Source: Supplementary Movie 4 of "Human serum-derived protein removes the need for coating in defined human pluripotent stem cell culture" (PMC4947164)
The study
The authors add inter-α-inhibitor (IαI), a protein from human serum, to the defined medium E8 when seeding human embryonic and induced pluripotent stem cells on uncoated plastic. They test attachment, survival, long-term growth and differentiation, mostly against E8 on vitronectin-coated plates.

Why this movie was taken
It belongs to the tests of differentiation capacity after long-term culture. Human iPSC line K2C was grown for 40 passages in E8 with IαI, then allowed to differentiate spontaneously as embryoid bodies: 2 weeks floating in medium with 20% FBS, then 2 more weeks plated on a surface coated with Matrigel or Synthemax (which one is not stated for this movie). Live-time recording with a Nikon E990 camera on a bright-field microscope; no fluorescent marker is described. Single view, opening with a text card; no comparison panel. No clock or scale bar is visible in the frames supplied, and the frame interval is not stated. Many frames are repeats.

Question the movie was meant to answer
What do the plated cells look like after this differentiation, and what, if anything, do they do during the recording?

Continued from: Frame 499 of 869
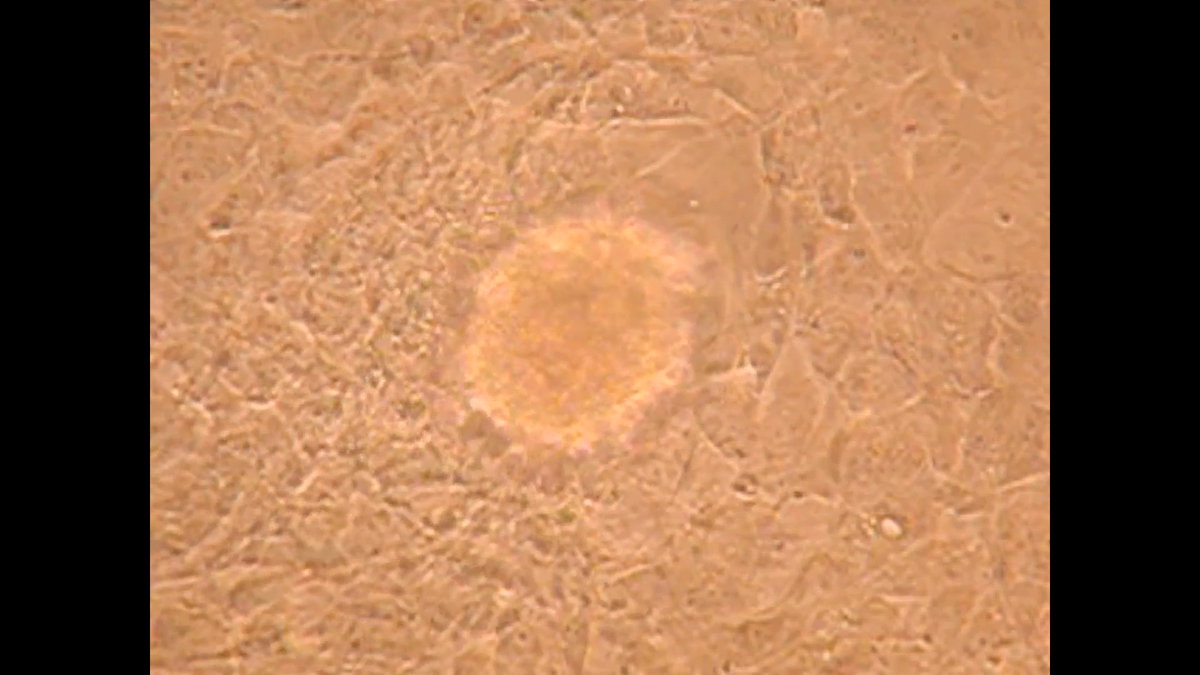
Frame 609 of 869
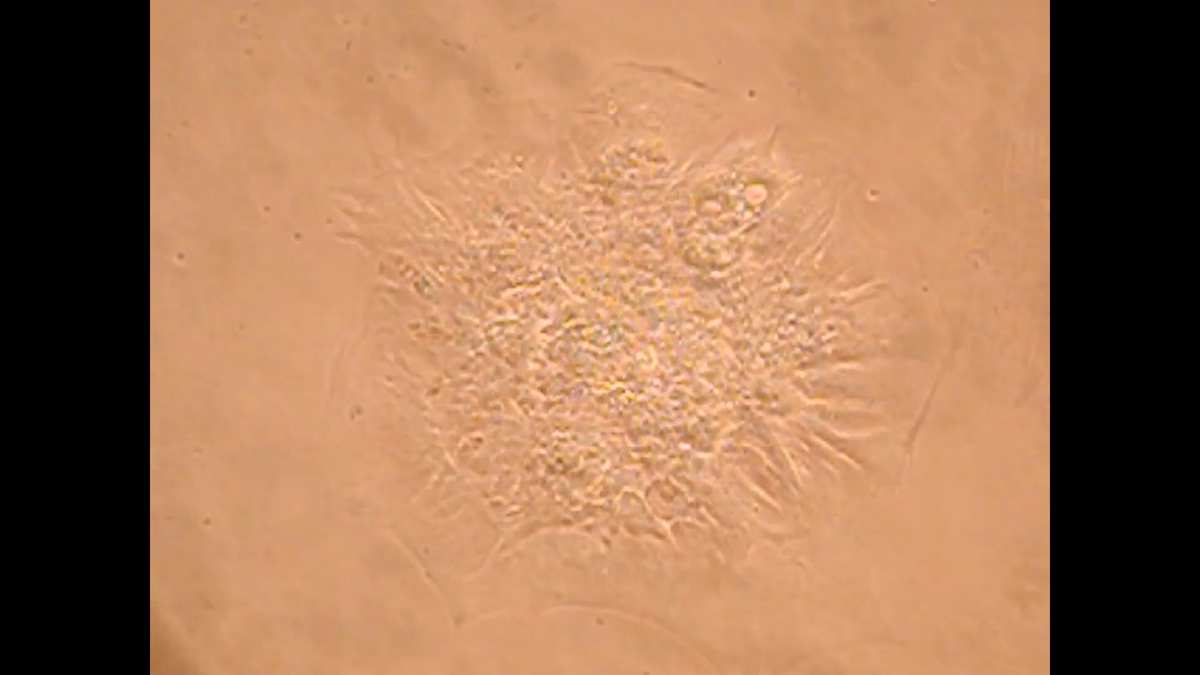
The third area finishes its second contraction by about frame 505, rests, and contracts a third time from about frame 585. At the peak, near frame 589, the crowded layer is again drawn together and the cluster is pulled toward it, while distant flat cells stay put; most of the movement has reversed by frame 597. The second and third onsets are about 96 frames apart, close to the interval before, with no beat between. That steady spacing fits pacemaker-driven firing of one coupled patch, though no clock gives a rate.

Between frames 601 and 603 the recording cuts to a fourth area, so that change is not a contraction. Here the K2C-derived cells form a flatter, granular colony, with elongated cells fanning out from its edge over sparsely covered surface. They probably crawl outward and anchor through integrins, as in other outgrowths. Rounded, clear structures near one margin may be vacuolated cells or small cysts. Brightness is still settling by frame 609, so these first frames cannot yet tell whether the colony is at rest or already shortened.

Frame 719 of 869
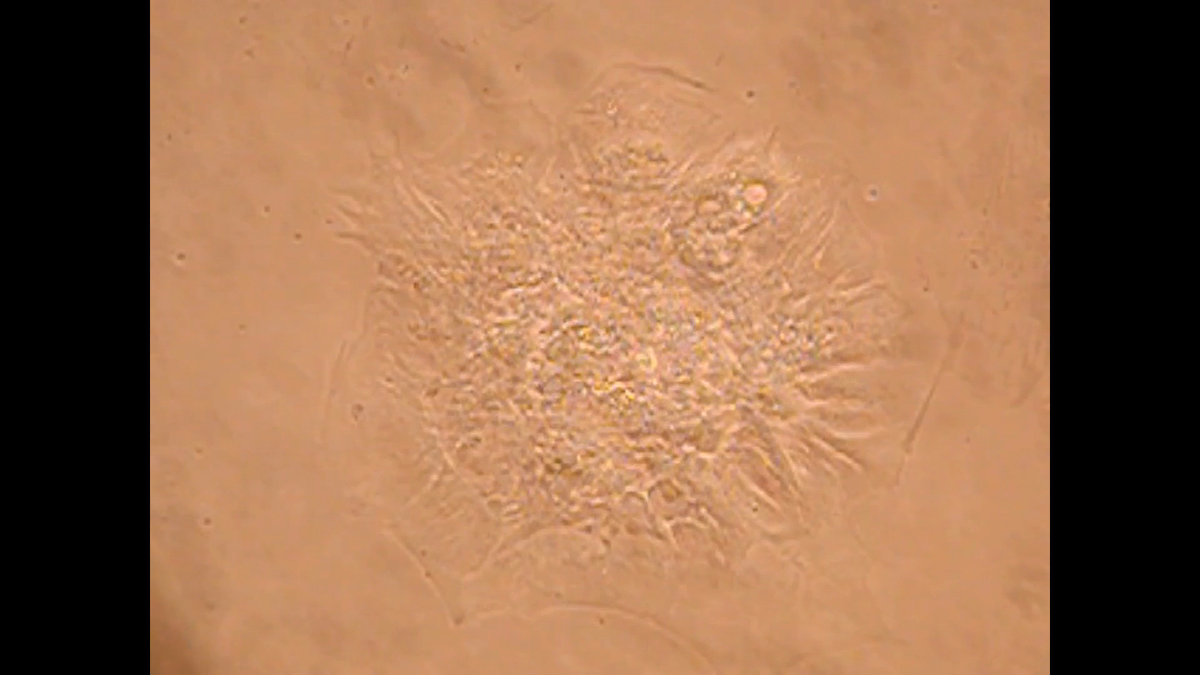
The colony in the fourth area beats from within while its edge stays anchored. It opens this interval partly shortened and eases out by about frame 623, probably the end of a contraction already under way. It then rests until about frame 691. A full contraction begins at about frame 693 and is held until about frame 711. The cells inside the fanned edge move inward by about one per cent of the colony's width, and the opposite side moves less and in a different direction. By frame 719 the fanned side is mostly released, while the opposite side still lags.

The fanned cells are stretched rather than carried: their outer parts move only about a quarter as far as their bases, and the isolated cells beyond stay put. Adhesions at the periphery therefore probably resist the pull, as expected for muscle shortening on stiff plastic, which would explain why the beat is so easy to overlook. The held shortening occupies more frames than the beats in the other three areas, perhaps because calcium stays high longer or because this clip runs at a different speed. The uneven release suggests that parts of the colony do not relax together. This adds a fourth contractile area to the cardiomyocyte interpretation.

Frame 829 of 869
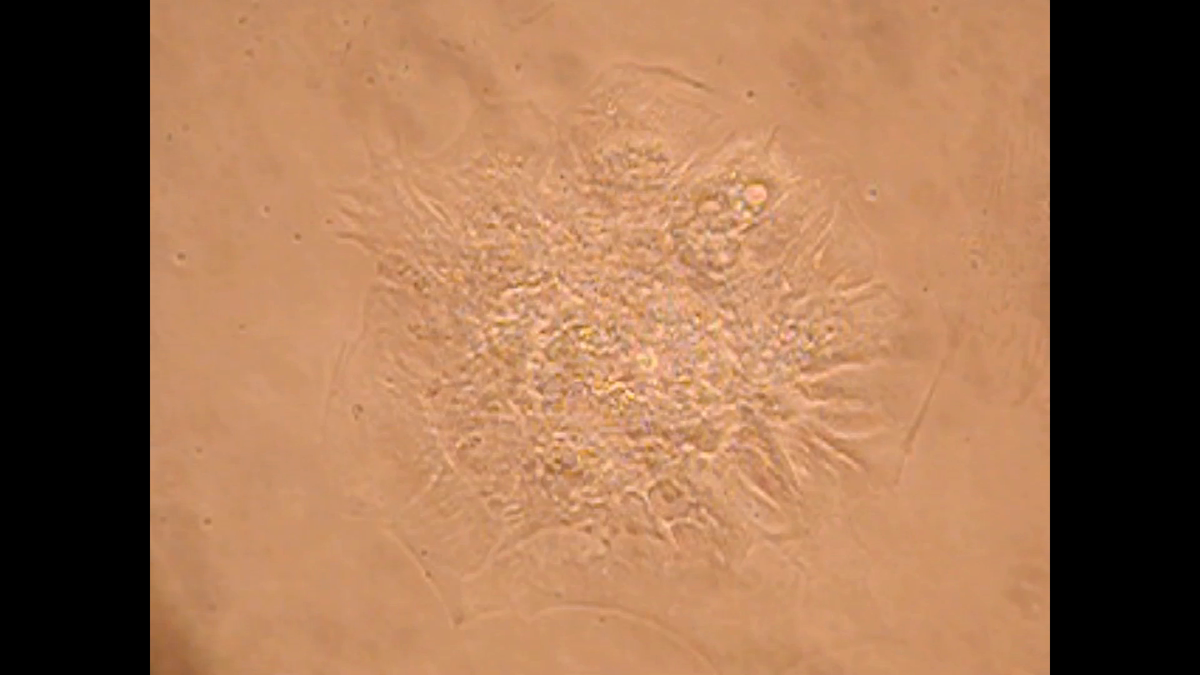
The colony in the fourth area relaxes, rests and contracts again. The movement left from the previous beat is gone by about frame 727, and the colony then stays almost still until about frame 799. From about frame 802 the cells inside the fanned edge are drawn inward again, the opposite side shifts in its own direction, and the shortened state lasts until about frame 821. At frame 829 release is under way. The same region moves by nearly the same small distance as before, while the sheet around the colony stays in place.

Two matching contractions with recoil show that this is coupled, spontaneously active tissue rather than random texture change. Their onsets are about 109 frames apart, which fits a steady pacemaker, although one full interval cannot establish regularity. The outer parts of the fanned cells again move much less than their bases, so adhesions hold while the cell bodies stretch and spring back. As before, the fanned side releases ahead of the opposite side; if both sides contain muscle, their relaxation is not simultaneous, but a passive side being pulled back late would look similar. The evidence for contractile, probably cardiac, cells now covers this colony too.

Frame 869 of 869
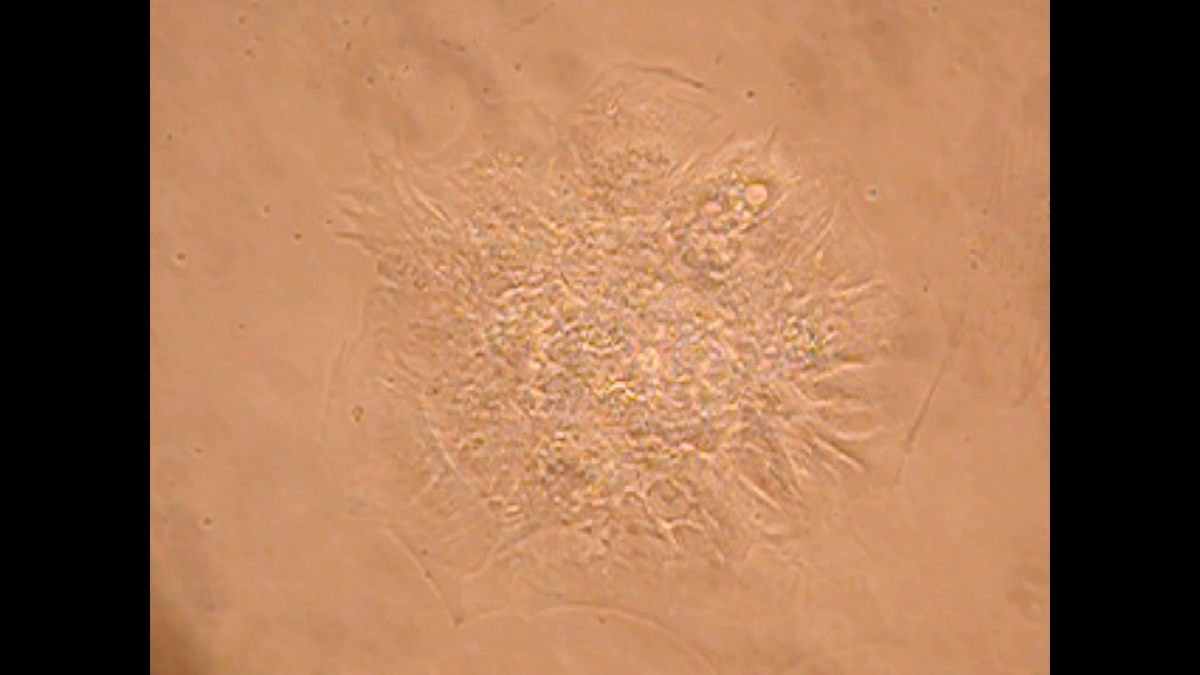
The colony in the fourth area completes its release and ends the recording at rest. The movement left at frame 829 fades by about frame 837, first on the fanned side and then on the opposite side, and no further beat begins by frame 869. The fanned cells and the surrounding sheet end where they were before the contraction, so adhesions held and the deformation was elastic. The quiet end is the expected pause: the rest after the previous beat was longer than the stretch recorded here.

Across the movie, local shortening and recovery in all four areas shows that K2C cells could still form spontaneously contractile tissue after 40 passages with IαI. The beats repeat at a steady spacing within each clip, and the surrounding cells move far less, so field drift does not explain them. Cardiomyocytes remain the likeliest source, although sarcomeric or electrical evidence would be needed to confirm them. The movie cannot show how often they form or whether IαI affects that.

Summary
K2C human iPSCs, kept for 40 passages in E8 with IαI, differentiated into mixed tissue that contracts spontaneously in all four areas recorded. In cardiomyocytes, the likeliest source, membrane pacemaker currents and calcium release trigger depolarisation. Calcium entry lets myosin pull on actin, gap junctions spread excitation, and calcium removal allows stretched neighbours to restore the shape. The movie shows only the mechanical result.

After the title card, a thick mass shortens from about frames 85, 129 and 171. From frame 196, a smooth-edged lobe puckers at the same flank from about frames 215, 288 and 362. From frame 388, a crowded cell layer draws together and pulls a compact cluster toward it from about frames 397, 489 and 585. The flatter colony shown from frame 603 opens at the end of a probable contraction, then shortens weakly from about frames 693 and 802 while its fanned edge stays largely anchored. Every beat is followed by recoil and rest. No clock was visible, so no rate can be given.

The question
The movie answers the question largely. The plated cells form thick masses, a crowded layer with a compact cluster, and a flat colony fringed by elongated cells. They beat: shortening and recovery repeat in each area at nearly even spacing, about 43, 74, 94 and 109 frames. Surrounding cells move far less, which argues against field drift. This clearly shows spontaneous contractile function after long-term culture.

The cardiomyocyte identity, stated on the title card, is well supported but unproven without sarcomeric, electrical or calcium evidence. Selected areas from one line, without a comparison, cannot show differentiation efficiency, all three germ layers or any effect of IαI.

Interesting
First, each area keeps its own steady interval, and these differ more than twofold. Separate pacemaker sites could explain this; in other work, beating embryoid bodies from human iPSCs ranged from 0.78 to 1.92 Hz (PMC6773847). I am confident of the spacing within clips, less so of the comparison, because clips may run at different speeds. The fine image grain gives no sign of looped footage. Timed recording with electrodes would test this, and ivabradine, which slowed such cells in that study, would probe the pacemaker current.

Second, the compact cluster in the third area is mostly carried by the crowded layer beside it, which compresses several times more. The conspicuous cluster may therefore not be the main muscle. Confidence is moderate, because the cluster is thick and its interior blurred. Calcium imaging followed by troponin T staining of both regions would test it.

Third, the flat colony shortens by only about one per cent of its width and holds that state longer than the other areas, in frames, and its two sides release at different times. Adhesions to stiff plastic may limit the shortening, and calcium may stay high longer or spread unevenly. I am sure of the movement but unsure of its cause. Calcium imaging with traction measurements on soft gels could separate these possibilities.

